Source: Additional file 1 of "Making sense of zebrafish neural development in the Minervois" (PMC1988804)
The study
The report summarises talks on zebrafish neural development and behaviour, with emphasis on live imaging. One talk used the posterior lateral line primordium, a group of cells in the embryo that gives rise to the posterior lateral line sensory system, as an example of collective cell migration, and asked how its cells coordinate their behaviour.

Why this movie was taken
It illustrates the primordium in the GFP reporter line used for this work. No mutation or treatment is stated; companion movies show a cxcr7 morphant and a cxcr4b mutant. The live zebrafish embryo carries a claudin-GFP reporter, described as specific for lateral line cells (green; in the frames the signal mainly outlines cells). Single panel, one colour, 124 frames. No clock, scale bar or labels are visible; the frame interval, scale, embryo age and body orientation are not stated.

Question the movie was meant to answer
How do the cells of the primordium behave over time, individually and as a group, in an embryo with no stated perturbation?

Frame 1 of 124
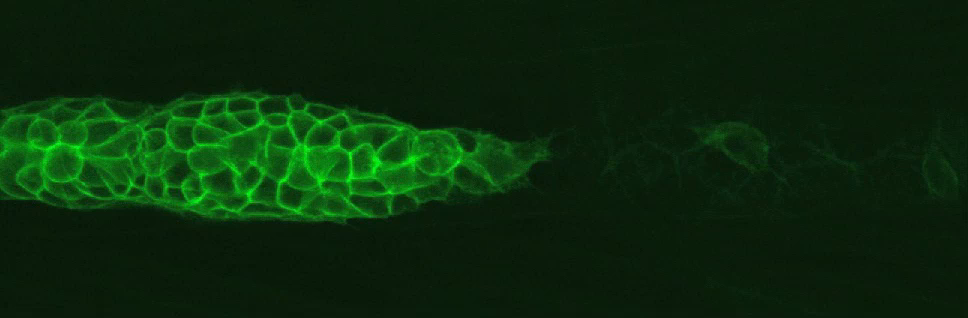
The posterior lateral line primordium is a cohesive group of epithelial-like cells that, in other work on zebrafish, travels under the skin along the flank toward the tail and leaves behind clusters that become neuromasts, the mechanosensory organs. That work shows the cells following a stripe of the chemokine Cxcl12a (Sdf1). Cxcr4b drives directed movement and is needed along the whole domain that expresses it, while Cxcr7 in the rear removes ligand and helps keep the group polarised (PMC7688310, PMC1847803). Fgf signalling organises trailing cells into rosettes, the precursors of neuromasts. With no stated perturbation, this movie asks how individual cells move, divide and rearrange while the group stays together.

Here the primordium is a compact, elongated tissue whose cells share continuous borders outlined by the claudin-GFP reporter. It narrows to a tip bearing fine protrusions, which is probably the leading edge, so the tail should lie in that direction; one frame cannot show movement. A slight waist separates the rearmost cells from the main body. Wedge-shaped cells taper toward bright foci both in the main body and in the rear cluster, where the focus sits among three rounded cells, so rosettes seem to be present or forming on both sides of the waist. These rounded cells, and another near the tip, may be preparing to divide. Dim cells, some branched, lie isolated ahead of the tip; their separation and shape suggest another cell type, though their identity is unknown.

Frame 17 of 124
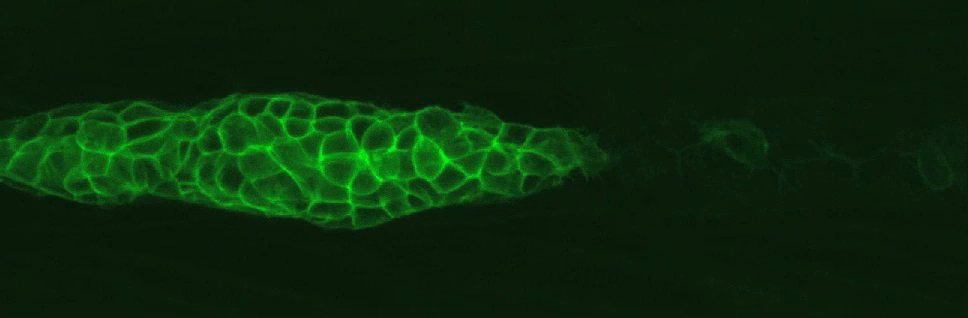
The primordium is migrating as one cohesive tissue, but its rear already lags. The isolated cells ahead hold their places while the tip advances, confirming that the tapered, protrusive end leads and arguing that these cells are not scouts from the group. The main junctional focus travels toward the tail, and the focus of the rear cluster covers about two-thirds of that distance, so the tissue lengthens while all of it moves. Leading-edge protrusions keep changing shape, and Cxcr4b signalling probably directs them, though this reporter cannot show that.

Mitosis proceeds without breaking the group. In the rear cluster, the large rounded cell beside the focus changes shape at frame 4 and gives two rounded profiles by frames 5–6, probably daughters, while the focus persists. Behind the tip, another rounded cell stays swollen through frame 9, pinches across its middle at frame 10 and forms two daughters by frame 11, lying side by side across the migration axis. One bulges at the margin, then flattens back among its neighbours by frame 17, still carried forward.

The bright main focus persists amid tapering cells and advances with them, supporting a rosette whose constricted apices travel intact. No cluster has been deposited in view.

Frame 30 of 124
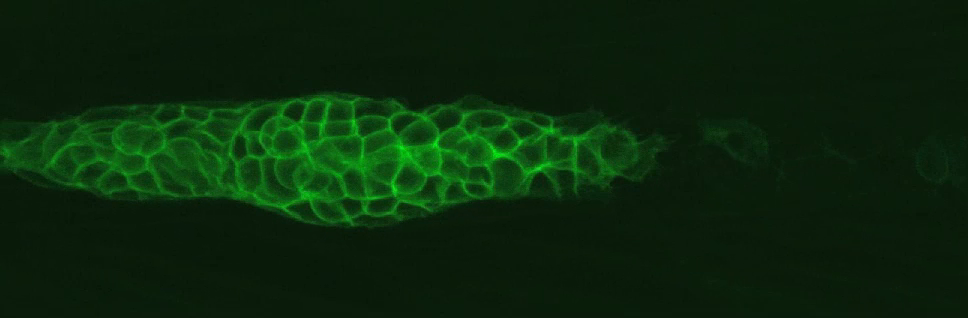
The primordium keeps migrating as one tissue. The bright junctional focus in its main body and a fainter one behind it advance by nearly equal amounts, keeping their spacing, and the rear cluster travels almost as far. Its tapering trailing end is now entering view without visible slowing, so there is still no sign of neuromast deposition. Cells converging on the two foci keep their relationship, strengthening the case for rosette-like apical contacts that hold during transport.

The front advances slightly farther than the main body. By frames 28–30 its narrow tip has become a broad, rounded cell with several fine protrusions, behind a narrower neck. Protrusive activity probably pulls this front forward, although the rounding could instead precede mitosis.

In the rear half of the main body, a swollen cell gives way to smaller, partly overlapping profiles by frames 26–30, possibly a division; cells overlapping in depth could look similar. The isolated cells ahead remain in place.

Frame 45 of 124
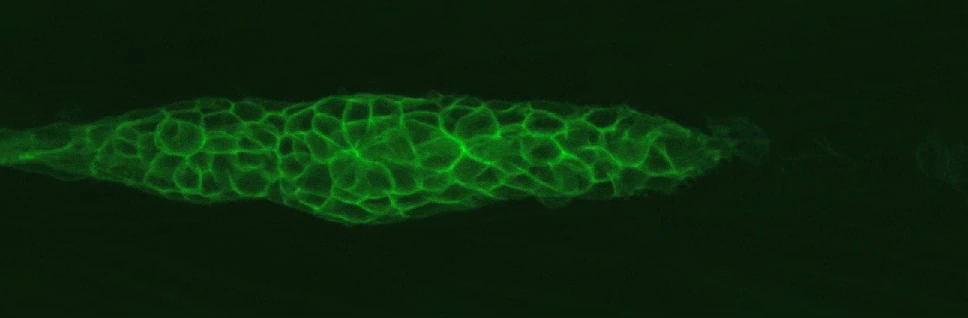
The primordium is refining its rosettes while it migrates. Behind the main junctional focus, the fainter second focus sharpens by about frames 37–43 as neighbouring cells draw into long wedges that radiate from it. In other work, Fgf-dependent apical constriction builds such rosettes and is probably acting here. A third convergence of borders nearer the front may be another rosette assembling. A rounded cell beside the second focus shows a bright line across part of it at frames 38–39, possibly cytokinesis, though overlapping cells could look similar; the focus sharpens regardless.

The tissue is also elongating: the rear focus covers only about two-thirds of the distance travelled by the main focus, so the lag of the rear cluster has widened again. The trailing end has been drawn into a thin strand, perhaps cells that will form the interneuromast chain, but the rear cluster still advances and is not deposited.

The rounded leading cell regains a tapered, protrusive shape by frame 33 without clear daughters, favouring a protrusive change over mitosis. From about frame 35 the tip reaches the nearest isolated cell, which stays put as the group closes on it, so the cell does not visibly block the primordium; whether it gives any cue cannot be seen.

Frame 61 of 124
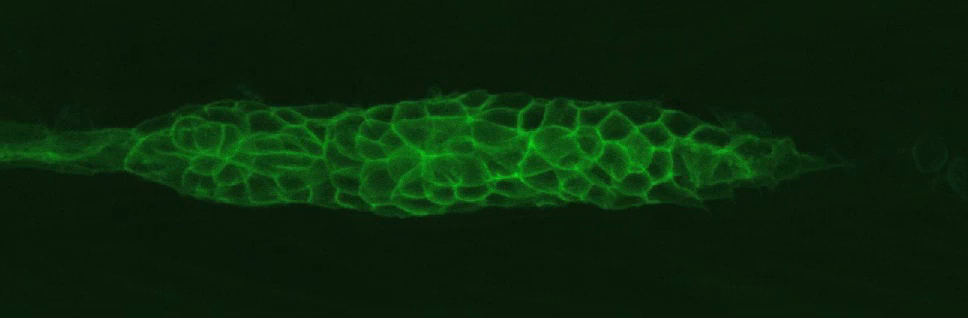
The primordium is drawing out along its length because its two parts keep moving at different speeds. The main rosette focus travels toward the tail while the rear cluster, moving at nearly its earlier pace, covers a little over half that distance. Cells between this cluster and the waist become long and narrow along the migration axis, suggesting the faster body is stretching them.

The rear cluster's own focus, carried along with it since the start, sharpens by about frames 55–61 as these elongated cells converge on it. The cluster therefore seems to be compacting into a more regular rosette, probably a proneuromast preparing for deposition, though it remains attached and its trailing border advances with it. A large rounded cell beside this focus shows an internal border from about frame 51 and gives overlapping profiles, possibly a division, although cells overlapping in depth could look the same. In other work, Cxcr4b falls and Cxcr7 rises in trailing cells, and each deposition follows a progressive slowing of the rear group (PMC1847803). The strand behind has broadened, consistent with future interneuromast cells.

Below one of the main-body foci, a cell rounds by frame 56 and a short bright border appears across it by frame 61, possibly cytokinesis. The leading edge extends a fine process by frame 61.

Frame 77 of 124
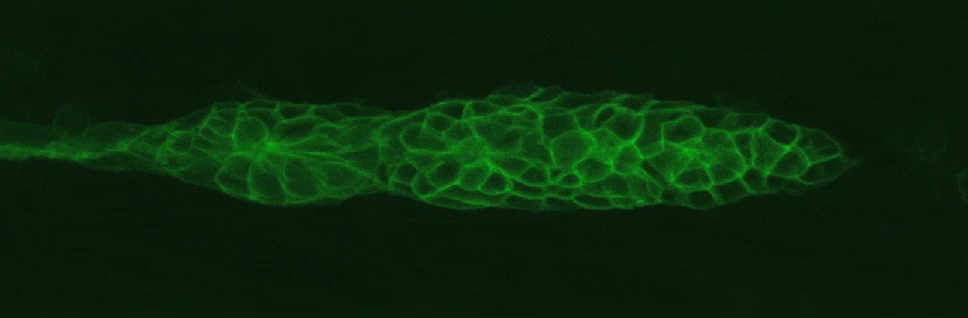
The rear cluster is maturing into a rosette while still being carried along. From about frame 72 its cells form long wedges radiating from a bright central focus, so their apices have probably constricted together, strengthening the proneuromast reading. The focus advances a little over half as far as the main rosette and the waist, and the waist narrows from both sides. The main body is therefore pulling away, but deposition is incomplete. Behind the cluster, border cells taper into the strand, probably under tension.

The leading edge changes mode. Its fine process withdraws, and from about frame 69 rounded, clearly bordered cells form a blunt front. The tip gains almost no ground between about frames 67 and 75 as the body catches up, then pushes out a small point by frame 77. Leaders may be cycling between protrusion and retraction, though a change in focal plane could hide thin protrusions. Behind them, a convergence of borders brightens by frame 77, perhaps a new rosette.

The short border beside the main-body focus persists through about frame 69, favouring cytokinesis without proving it.

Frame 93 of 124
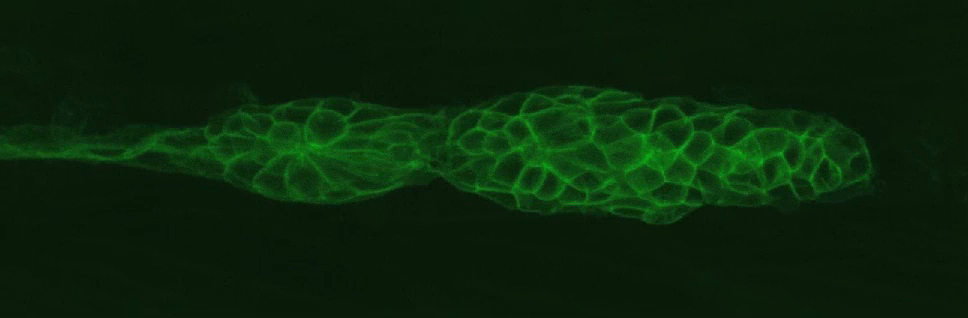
The rear rosette and the main body are now drawing apart at the waist. The main rosette focus and the waist keep migrating tailward, while the rear focus covers about three-quarters of their distance. A small unlabelled gap appears along one side of the waist by frames 84–86, is widest and as dark as the surroundings at about frames 88–90, and is already shrinking by frame 93, when the borders there are sparse and faint. Cells there may be losing and remaking contacts under tension, although some could have left the focal plane. At the other end, the rosette rounds off from a thin, braided strand of stretched cells, as expected of a future interneuromast chain. It still moves forward, so deposition remains incomplete.

The leading tip stalls from about frame 79 to 89 and even slips back slightly as its small point withdraws, leaving a broad, blunt front by frame 85; it advances again by frame 93. Meanwhile the body behind keeps coming and shortens slightly, so rear and middle cells probably generate traction too rather than being towed only by the leaders. In other work, cells along the whole primordium extend lamellipodia in the direction of travel (PMC7688310).

From frame 85 a marginal cell bulges outward yet travels with the group. A swollen cell beside the rear focus may be preparing for mitosis; neither visibly divides.

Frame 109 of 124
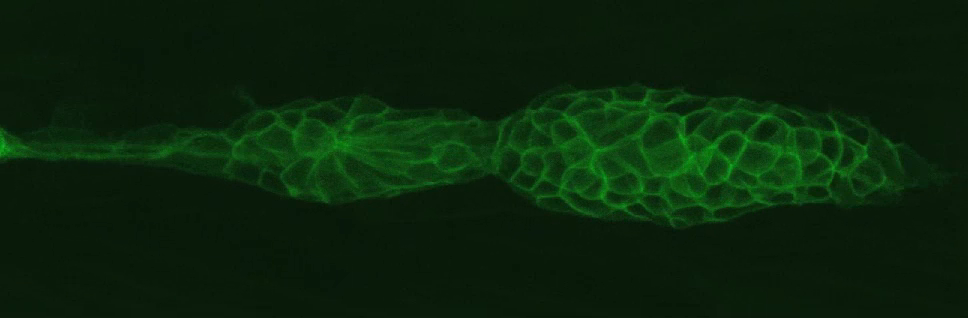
The rear proneuromast falls further behind as the whole tissue slows. The main body now covers less ground per frame than before, and the rear rosette pauses most: all its parts slow together at about frames 102–107, when its focus moves at roughly a third of the body's pace, before it begins to move on again. Cells ahead of the focus form ever longer wedges reaching to the waist, so adhesion probably still transmits pull from the departing body, whose rear border rounds off. The gap at the waist has filled by frame 95 and the waist, now much thinner, remains bridged by labelled cells, so it was not a lasting loss of contact; separation is unfinished.

The blunt front becomes tapered and protrusive again from about frame 97, and its tip now outpaces the cells behind it. This supports cycling between protrusion and retraction among the leaders.

The swollen cell beside the rear focus elongates at frame 100 and gives two smaller rounded profiles by frame 101, probably a division, while the focus persists. Another cell rounds near the waist but stays with the rear cluster, without visibly dividing. A bright junctional region enters view along the trailing strand from frame 104; its identity is unclear.

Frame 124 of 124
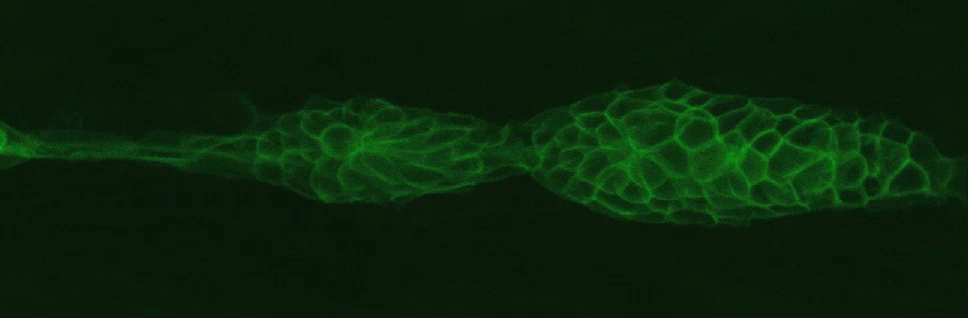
The rear proneuromast remains tethered as the movie ends: after its pause it moves on again, its focus covering roughly two-thirds to three-quarters of the distance travelled by the main-body foci, and its trailing border follows. The waist stretches from a tight constriction into a longer, fainter bridge of narrow cells, and the departing body's rear border becomes tapered, probably because remaining contacts still bear tension. Over the whole movie the distance from the rear focus to the waist has more than doubled, so the movie captures progressive separation without a completed deposition.

Within the main body, borders converge more clearly on its rearmost focus by frames 121–124, consistent with the next rosette maturing as the older one lags. A rounded cell just ahead of it is probably preparing for mitosis, but does not divide. Near the waist, the previously rounded cell loses its round profile without clear daughters.

The leading cells advance farther than the body, lengthening it slightly, until their thin protrusions leave view. The bright junctional region on the trailing strand also edges tailward, suggesting the strand is still being drawn along; its identity stays unresolved.

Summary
The primordium migrates as one cohesive epithelial-like tissue while its trailing cells organise into sensory-organ precursors. In other work, Cxcl12a guides this migration through Cxcr4b and Cxcr7, and Fgf drives rosette assembly; the claudin-GFP reporter shows only cell outlines and junctional foci.

From the first frames, rosette foci in the main body and in the rear cluster are carried along intact, but the rear moves more slowly, covering about two-thirds of the main body's distance over the whole movie. By frames 37–43, wedge-shaped cells sharpen a second focus in the main body. By frames 55–77, the rear cells draw into long wedges around their existing focus, forming a distinct rosette, probably a proneuromast, with a thin strand of stretched cells behind it. The waist narrows from about frame 77 and lengthens into a bridge of narrow cells. The whole tissue slows in the last third, by roughly 40% in the main body, and the rear rosette pauses briefly at about frames 102–107 before moving on. Leaders alternate between protrusive and blunt shapes, and divisions leave the group intact. At frame 124, the proneuromast is still tethered, so deposition is incomplete.

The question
The movie answers the question clearly for the group and partly for individual cells. As a group, the primordium advances tailward without scattering, and a steady difference in speed, present from the start, gradually separates a faster main body from a slower rear rosette. Companion movies show the contrast: the cxcr7 morphant group stretches with little net advance, and the cxcr4b mutant group stays rounded in place. Individually, cells largely keep their neighbours around rosette foci. Leaders extend and withdraw protrusions (tapered at 61, blunt at 69–75 and 85–93, tapered again from about 97). Rounded cells divide in transit, clearly at 10–11 and probably at 4–6 and 100–101. Cells between the rear focus and the waist elongate (45–124). Complete cell tracks, depth and lineages are not resolved, final deposition is not shown, and the chemokine and Fgf mechanisms cannot be read from this reporter.

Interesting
1. The tip stalls twice (about frames 67–75 and 79–89) as the front turns blunt and the body catches up, then moves ahead when it tapers again. Leaders may cycle between protrusion and retraction, with followers generating their own traction, as lamellipodia along the whole primordium suggest in other work (PMC7688310). I am sure of the changes in pace, less of the cause, because focus could hide protrusions. Mosaic actin labelling in depth, or ablating leaders, would test this.

2. The rear rosette lags by a similar proportion from the start, rather than braking once, and it and apparently the strand behind it keep moving tailward while the waist thins. This fits the progressive slowing described before deposition (PMC1847803), and suggests that deposition also depends on adhesion yielding. The lag is clear, but tension is inferred. Laser-cutting the waist should produce recoil and stop the rosette if it is being towed; continued movement would indicate traction of its own.

3. Dim isolated cells ahead hold their places as the primordium reaches and passes them, and another dim cell beside the trailing strand also stays still to the end. They are probably a separate resident population that does not visibly block the group. Their stillness is clear, and it also shows that the tissue's slowing is not drift of the embryo, but their identity and any signalling role are not known. Lineage markers would identify them, and ablating them before arrival would test for any effect on speed or path.

